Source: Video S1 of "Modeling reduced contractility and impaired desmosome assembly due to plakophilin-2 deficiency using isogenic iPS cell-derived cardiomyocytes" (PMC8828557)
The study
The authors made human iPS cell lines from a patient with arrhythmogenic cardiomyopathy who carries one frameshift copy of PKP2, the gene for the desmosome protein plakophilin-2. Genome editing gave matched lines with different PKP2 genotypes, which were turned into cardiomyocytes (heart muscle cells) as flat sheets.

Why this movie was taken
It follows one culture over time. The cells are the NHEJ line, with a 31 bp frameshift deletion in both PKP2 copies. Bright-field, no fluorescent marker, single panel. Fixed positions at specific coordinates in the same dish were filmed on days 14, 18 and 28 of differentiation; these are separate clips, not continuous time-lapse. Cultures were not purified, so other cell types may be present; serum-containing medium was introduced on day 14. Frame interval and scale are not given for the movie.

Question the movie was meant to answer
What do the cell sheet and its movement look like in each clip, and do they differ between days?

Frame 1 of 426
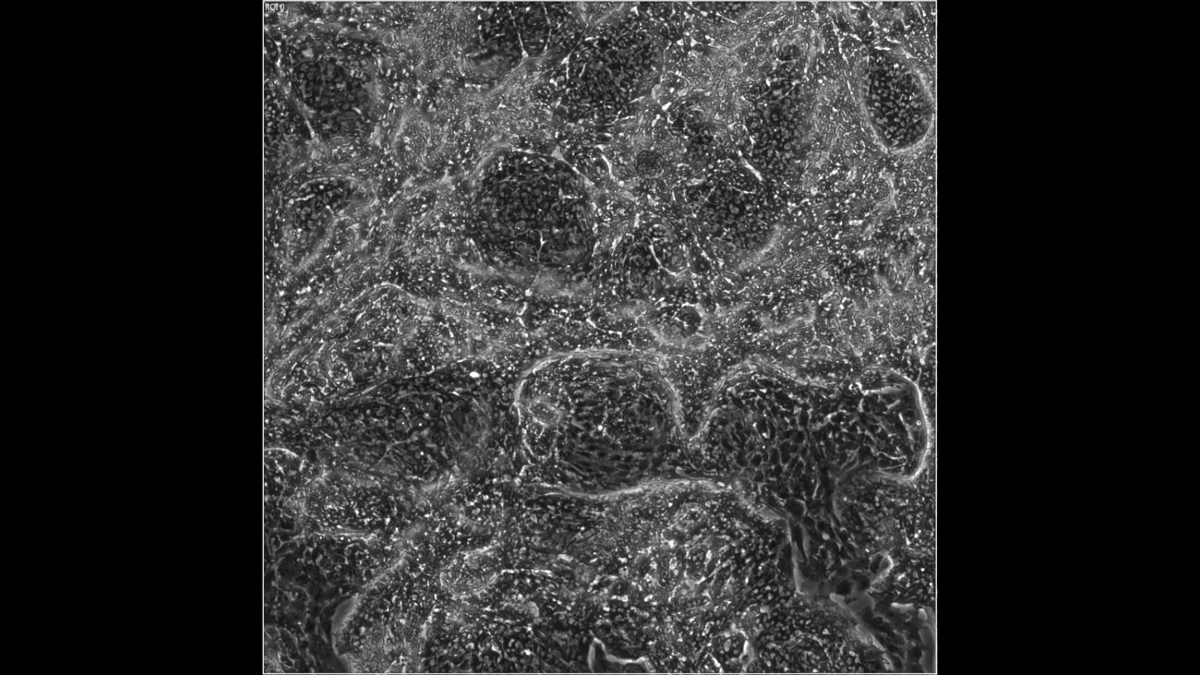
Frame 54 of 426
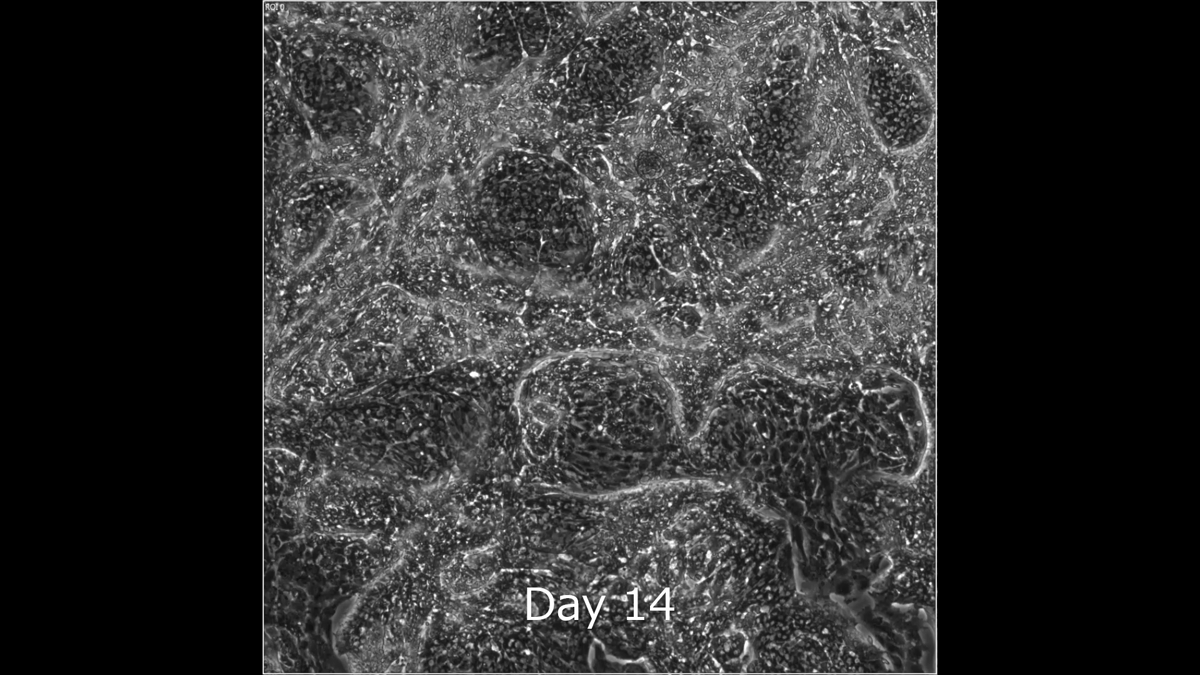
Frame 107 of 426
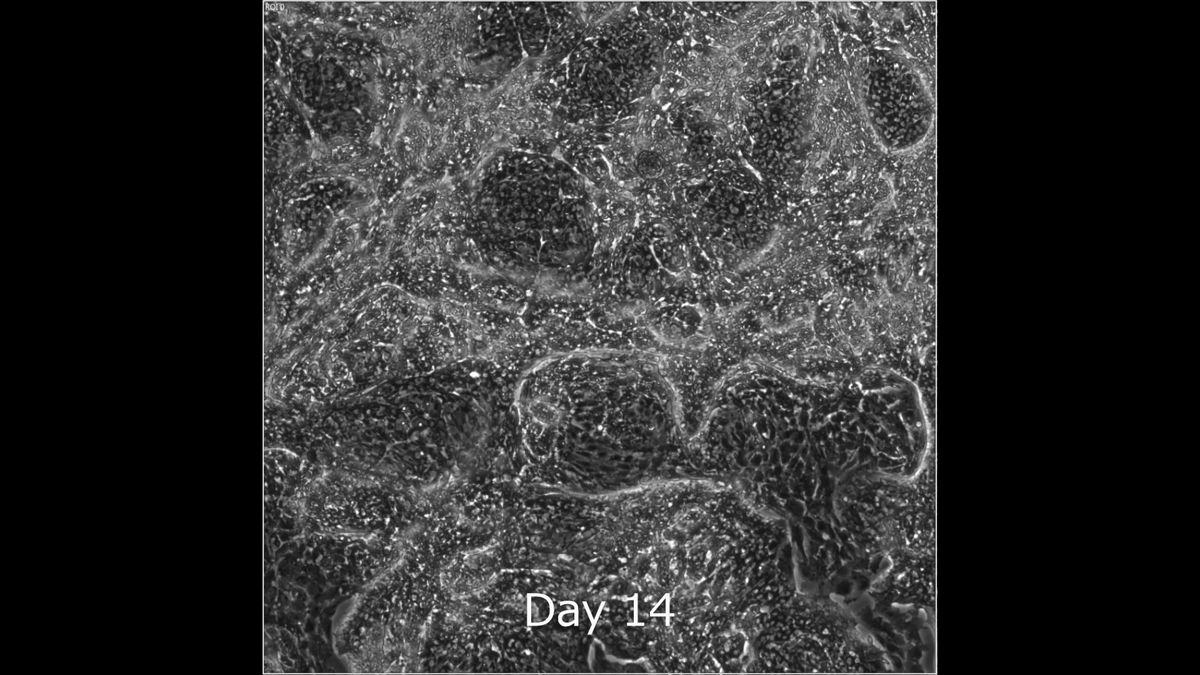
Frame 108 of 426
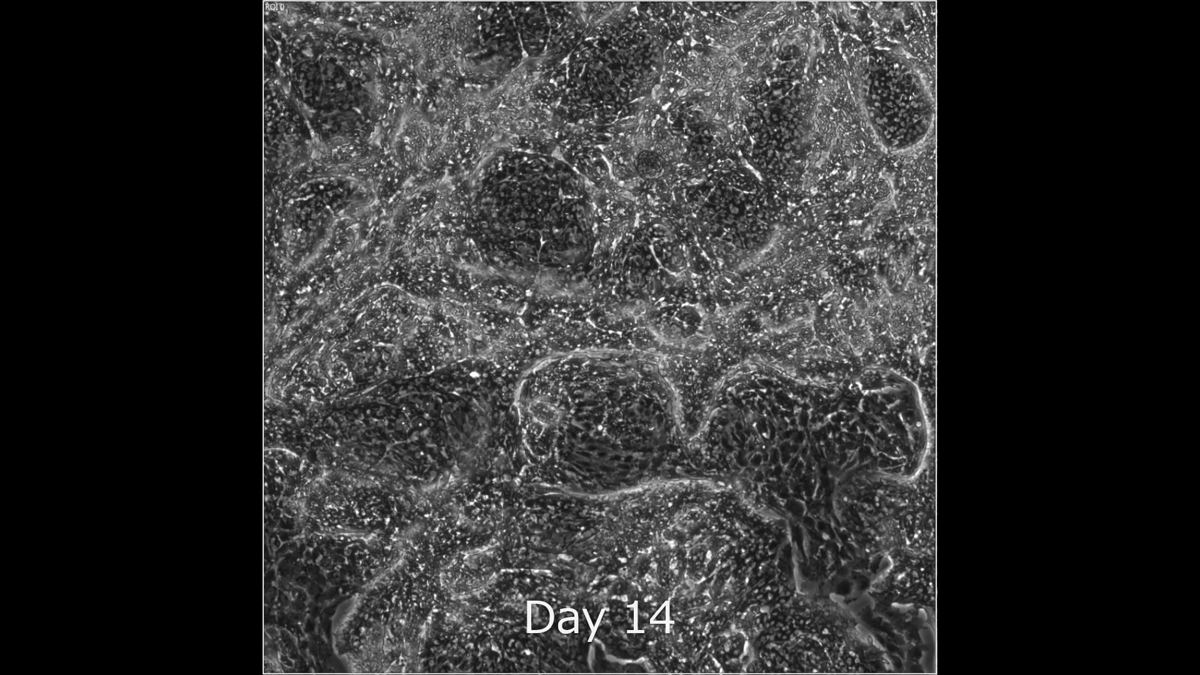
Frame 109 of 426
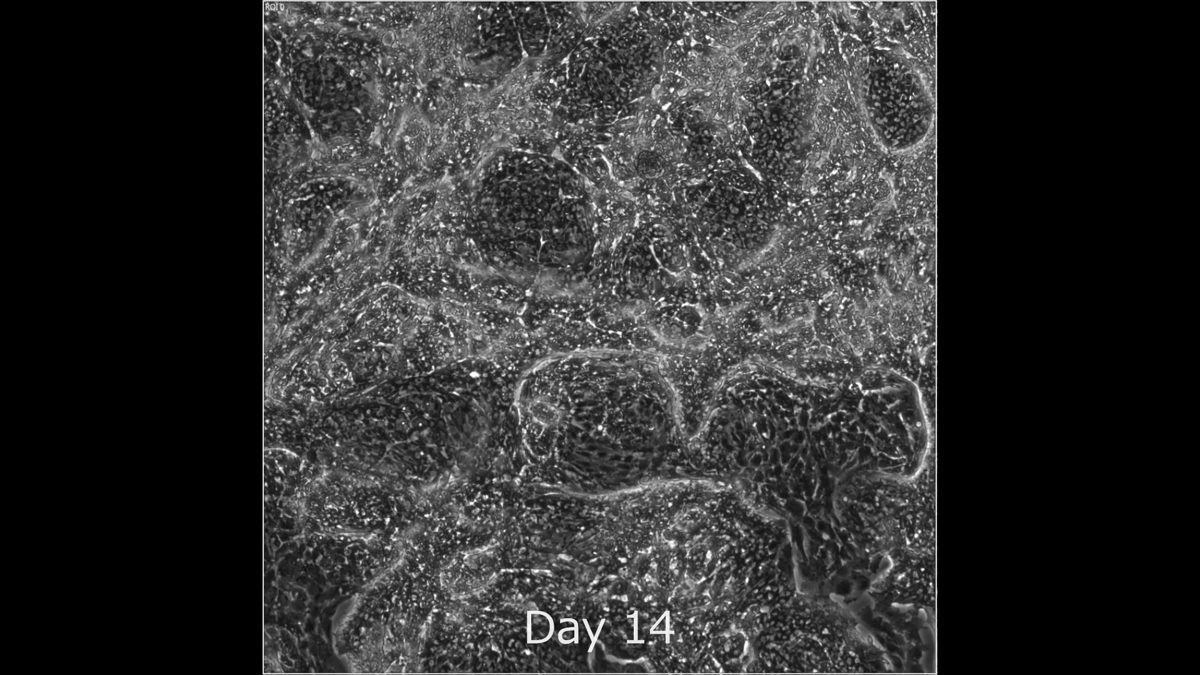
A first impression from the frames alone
Two day 14 strands already look locked to each other; the right-hand tissue is the irregular one. The notes say each strand keeps its own schedule, but their peak times say otherwise for one pair. The upper-left strand peaks at about 72, 92 and 111 and the lower-left tissue at about 80, 100 and 120, a lag of 8, 8 and 9 frames with matching intervals near 20. Only the right-hand tissue (56, 83, 105) wanders against them. Inference: the left half may already be one coupled domain at day 14, so by day 18 one irregular region may have joined it rather than many islands fusing. The left side still leads the lower left by about 6–7 frames at day 18 (230–231 then 237), so the link may persist. Three or four beats cannot exclude two independent pacemakers with similar rates.

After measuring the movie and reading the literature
Heart-sheet beats may circle a hole
In one film of a heart-cell sheet lacking plakophilin-2, the day-14 contraction wave appears to run about two and a half times round a hole before a beat from another strand takes over, so the "locked" left and "irregular" right look like parts of one connected sheet changing rhythm.

No voltage recording, cut or replicate dish is available, so what follows rests on movement in one field, and on one termination event.

The first reader saw two day-14 strands on the left beat with a fixed lag while the right wandered, and inferred a coupled left domain with an outsider. The late times are right: in 3 of 3 pairs from frame 53, upper left leads lower left by 8 frames. In the three beats before, the lag slides 1, 4, 8 and the other strand leads. The right is no outsider: 5 of 5 of its beats follow the middle band by 7-11 frames, and its long gap copies one there.

Motion maps suggest one connected sheet in two regimes. Until about frame 56 contraction passes right, septum, lower right, lower left, middle and right again, every 19-20 frames. Phase turns once around the central hole in 46 of 47 frames from 3 to 49, and in 0 of 72 from 50 to 121 (27 settings). A beat then descends the upper-left strand, reaches the middle and lower left early, and the circulation ends. After a pause, beats enter from the upper left and sweep across.

I infer re-entry broken by that beat, about 60%. Counting against it: the middle-to-right step is a jump of 8-10 of 20 frames, which may be a block line; four unrelated patches in a ring would show a full turn by chance a third of the time; and frame differences give a weaker result. A right-hand or lower-left pacemaker with one-way block therefore remains possible. Against a right-hand source, it fired on time at 54 and then waited 27 frames for a wave.

On day 18 the phase turns the other way round a left-hand hole in all 133 tested frames, but a sharp 6-8 frame step and no perturbation leave re-entry about even with a source plus block. Loops passing a strict run test: 22 of 776 and 48 of 1,345 in NHEJ days 14 and 18, 0 of 207 on day 28, 0 of 6,237 in Hetero, 1 of 6,812 in HDR. These are one movie per genotype; a second NHEJ field was inconclusive. Cause by genotype is untested.

The paper reports slow propagation and 2:1 block; word searches find no re-entry. Anchored re-entry has been imaged by motion in drug-treated human sheets, and a review cites rotors in Pkp2-deficient monolayers. This is a probable new case of a known kind. Calcium imaging with a septum cut would decide.

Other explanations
1. Source at or beyond the right edge at 20 frames, waves ending at a block line between middle and right: about 17%. For: the 8-10 frame jump there. Against: after 54 it should fire near 74; it fired at 81-82.
2. Source in LL with one-way block to lower right, later overdriven by UL: about 12%. For: LL's 20-frame interval after reset. Against: block would have to vanish at frame 58 with the rate unchanged.
3. Independent islands with similar rates: about 6%. For: winding of 1 arises by chance in a third of random 4-patch rings. Against: constant neighbour lags for several beats, all changing together at 53-61.
4. Left locked, right separate (first reader): about 3%. For: late lag. Against: drift early, R follows the middle in 5 of 5 beats.
5. Passive tugging, smoothing or label: about 2% as whole account; local shortening follows the same order.
Day 18: re-entry about 50%, right-hand source plus block line about 45%; the lag map has a sharp 6-8 frame step near (300,500) and nothing perturbs it.

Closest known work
Nearest opened: PMC5715012: Sony motion imaging of human iPS cardiac tissue sheets shows anchored and meandering spiral re-entry. Same read-out and kind of event; differs in being induced by a channel blocker in 3D sheets, not PKP2-null with holes.
PMC13148952 (opened; review): cites Deo et al. 2011 on rotor/re-entry initiation in Pkp2-deficient monolayers. Same gene; primary paper not opened.
PMC8828557 (opened): same cells; slow propagation and 2:1 block, no re-entry.
PMC10545490 (opened by passages): PKP2 R413X/+ tissues have slow calcium waves, said to raise re-entry risk.
PMC10932571 (opened by passages): PKP2-null micro-muscles conduct slowly.
PMC6004038, PMC4452796 (not opened, abstracts): spontaneous re-entry in HL1-6 and rat monolayers, so no mutation is needed.
Left as new: a probable drug-free circuit at a hole in one human PKP2-null field, with one termination on film.

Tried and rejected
- Left pair locked throughout: refuted by its first three beats.
- Right as an independent oscillator: refuted in 5 of 5 beats.
- Keyframe or splice as cause of the change near 61: spikes recur every 30 frames without it.
- Winding number alone as proof: rejected, because chance gives 33% for four unrelated patches and smoothing hides an 8-10 frame jump.
- "A slow middle-to-right step of the same size in both regimes": withdrawn, since displacement peaks give 6-8 frames but event times give less after the switch.
- Repeat in a second NHEJ field (Video S2): inconclusive.
- Day 28 NHEJ: few testable loops (207), so a weak negative. Hetero day 18 alternates strong and weak beats; negative at 29 and at 14.5 frames.
- Seconds and micrometres: frame interval of the movie not stated, so not used.

